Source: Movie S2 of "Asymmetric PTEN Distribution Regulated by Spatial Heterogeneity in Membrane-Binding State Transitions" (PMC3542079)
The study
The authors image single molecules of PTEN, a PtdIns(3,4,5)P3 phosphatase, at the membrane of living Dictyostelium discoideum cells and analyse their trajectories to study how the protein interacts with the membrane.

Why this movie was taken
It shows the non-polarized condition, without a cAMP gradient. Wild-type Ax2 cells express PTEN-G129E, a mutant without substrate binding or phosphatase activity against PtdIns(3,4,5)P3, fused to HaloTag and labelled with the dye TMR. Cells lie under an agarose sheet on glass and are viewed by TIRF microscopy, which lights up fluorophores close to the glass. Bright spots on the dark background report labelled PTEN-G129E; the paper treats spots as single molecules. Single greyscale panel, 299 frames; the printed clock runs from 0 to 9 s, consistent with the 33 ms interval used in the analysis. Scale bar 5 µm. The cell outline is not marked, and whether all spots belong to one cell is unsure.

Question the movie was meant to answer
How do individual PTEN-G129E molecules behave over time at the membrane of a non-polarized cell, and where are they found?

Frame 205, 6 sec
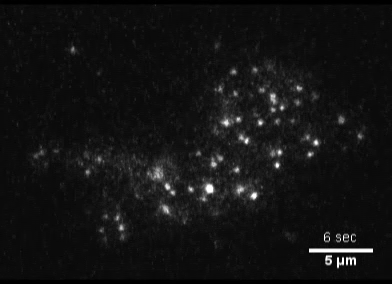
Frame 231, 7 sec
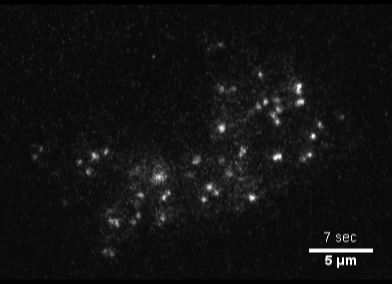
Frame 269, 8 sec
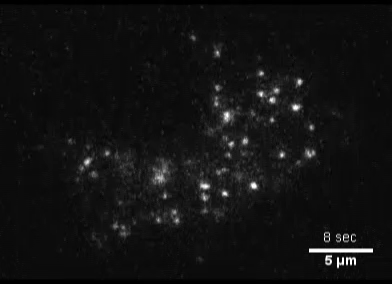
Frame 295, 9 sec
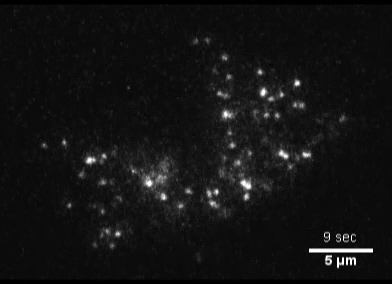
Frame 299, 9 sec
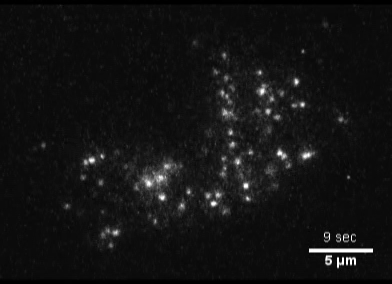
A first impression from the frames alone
A long, nearly straight column of PTEN-G129E forms and is re-occupied for about a second. Seen: from about frame 269, several molecules line up below the protrusion. By frames 295 and 299 the column spans most of the cell's depth, and a dim gap separates it from the central haze group. Individual members change between frames 273, 281, 290 and 299, but the line remains. Earlier alignments dissolved within tenths of a second, so this one looks different. Inference: molecules may be binding or slowing along a ventral fold, a contact edge, a cortical actin boundary or the border between two touching cells. It is continuous with the protrusion base, so it could be a ridge connected to that extension. A passing edge preference could be hidden in the whole-movie average, which showed none.

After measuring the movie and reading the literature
A row of PTEN spots no rarer than chance
In the last third of a second about ten PTEN spots fall in a row across one cell, but rows this full arise in about one in ten random layouts of the same tracks, and the row is held together mostly by a few long-lived molecules.

Three things cannot be tested here: whether membrane, actin or contact with the glass changes along the row, whether it outlasts the movie, and whether it recurs in another non-polarized cell. This is one row in one footprint.

The row itself is visible. Spots fall along about 11.5 µm, 12 degrees off vertical, with 3 px scatter. It fills gradually, from 6 members at frame 269 to 9 at 290 and 11 at 295 and 299. The full row thus lasts about 0.3 s, not a second. Nor is it mainly re-occupied: 174 of 267 detections on it (65%) come from tracks of at least 40 frames, and 7 of 9 members at frame 290 remain at 299.

Is it fuller than chance? The fairest test moves whole tracks to random places in the footprint, keeping their lifetimes and motion, and searches for the best line in the same way in data and null. For the last 10 frames the column is the fullest line in the cell, with 9.7 molecules per frame against 8.3 in random layouts; 10 of 100 layouts do as well. For the last 35 frames it holds 6.9 against 7.1, p 0.55. Single-frame tests give p 0.07-0.72 depending on frame and strip width. Lines of other orientation with equal or larger z occur earlier.

Some results lean the other way. The last 10 frames have the highest z (1.59) of 17 windows. The strip holds 2.7 times its area share of molecules at the end, and 1.7-2.0 times at three of four earlier times, though it was chosen because it was full. A finer-angle fit at frame 299 exceeded all 60 null draws, but that comparison was not like for like. The scan would notice 11 planted molecules; it would hardly notice 8. A weak preference therefore remains possible.

Motion gives no sign of a rail. Step variance along and across the line is equal (ratio 0.97, CI 0.71-1.39, 17 tracks), and similar for neighbours. The upper part runs near the left margin of the upper lobe, while the lower half is well inside the cell.

In Movie S1, 0 of 9 sampled frames had an excess line. The source passages and nine figures opened neither mention nor plot such lines. The nearest opened paper, PMC4161299, reports PTEN hopping, with no lines in the passages read. Topography can mimic clustering, which is why a membrane dye would be needed.

I judge chance alignment of persistent molecules 80% likely. That is an inference from not beating the null, not a demonstration that no structure exists.

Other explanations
1. Left margin of the upper lobe contributes to the upper part (about 35% as a contributor, not exclusive). For: kymographs put the margin about 10-15 px outside the line at y 60-125. Against: on the thresholded blurred footprint the line is 14 px from the edge at y60 but 43-61 px inside at y120-160.
2. Ventral fold, ridge or close-contact strip, with more membrane or light (about 10%). For: density above area share since about frame 100. Against: line excess p 0.10-0.55 and no step anisotropy. Untestable without a membrane dye or IRM.
3. Actin boundary slowing or binding PTEN (about 3%). Step variances on and off the line are alike; no actin channel.
4. Border of two touching cells (about 3%). Footprint is one connected region in the windows drawn; outlines are unmarked, so not excluded.
5. Compression or repeated frames (about 1%). No repeated frames; members track as separate spots.

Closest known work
Nearest opened: PMC4161299 (passages): single PTEN molecules in Dictyostelium under agarose by TIRFM; hopping and rebinding; no linear arrays in the passages read.
PMC3542079 (opened, source): same data; normal diffusion on average, uniform localization; no lines in what I read.
PMC11217499 (passages): randomly distributed membrane molecules can look clustered through topography; same caution as rival 2, other cells and proteins.
PMC6203803, PMC7048775 (abstracts only): PIP3 and PI(4,5)P2 control of PTEN binding; nothing on lines.
Left as new: nothing I can support.

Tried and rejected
My first draft said the column was not the fullest line in the cell over the last second. That used a fixed column against a fitted line. With like-for-like fitting it ties for fullest over 35 frames and is the fullest over the last 10, so I dropped that claim and lowered the chance reading from 85% to 80%.
Smoothed-density null: p 0.32-1.00 in the last second and 1.00, but it clumps around long-lived molecules and is too lenient.
Greedy linking may join crossing molecules, especially the 251-frame track. Movie S1 was scanned with 3-frame averages, not tracks.

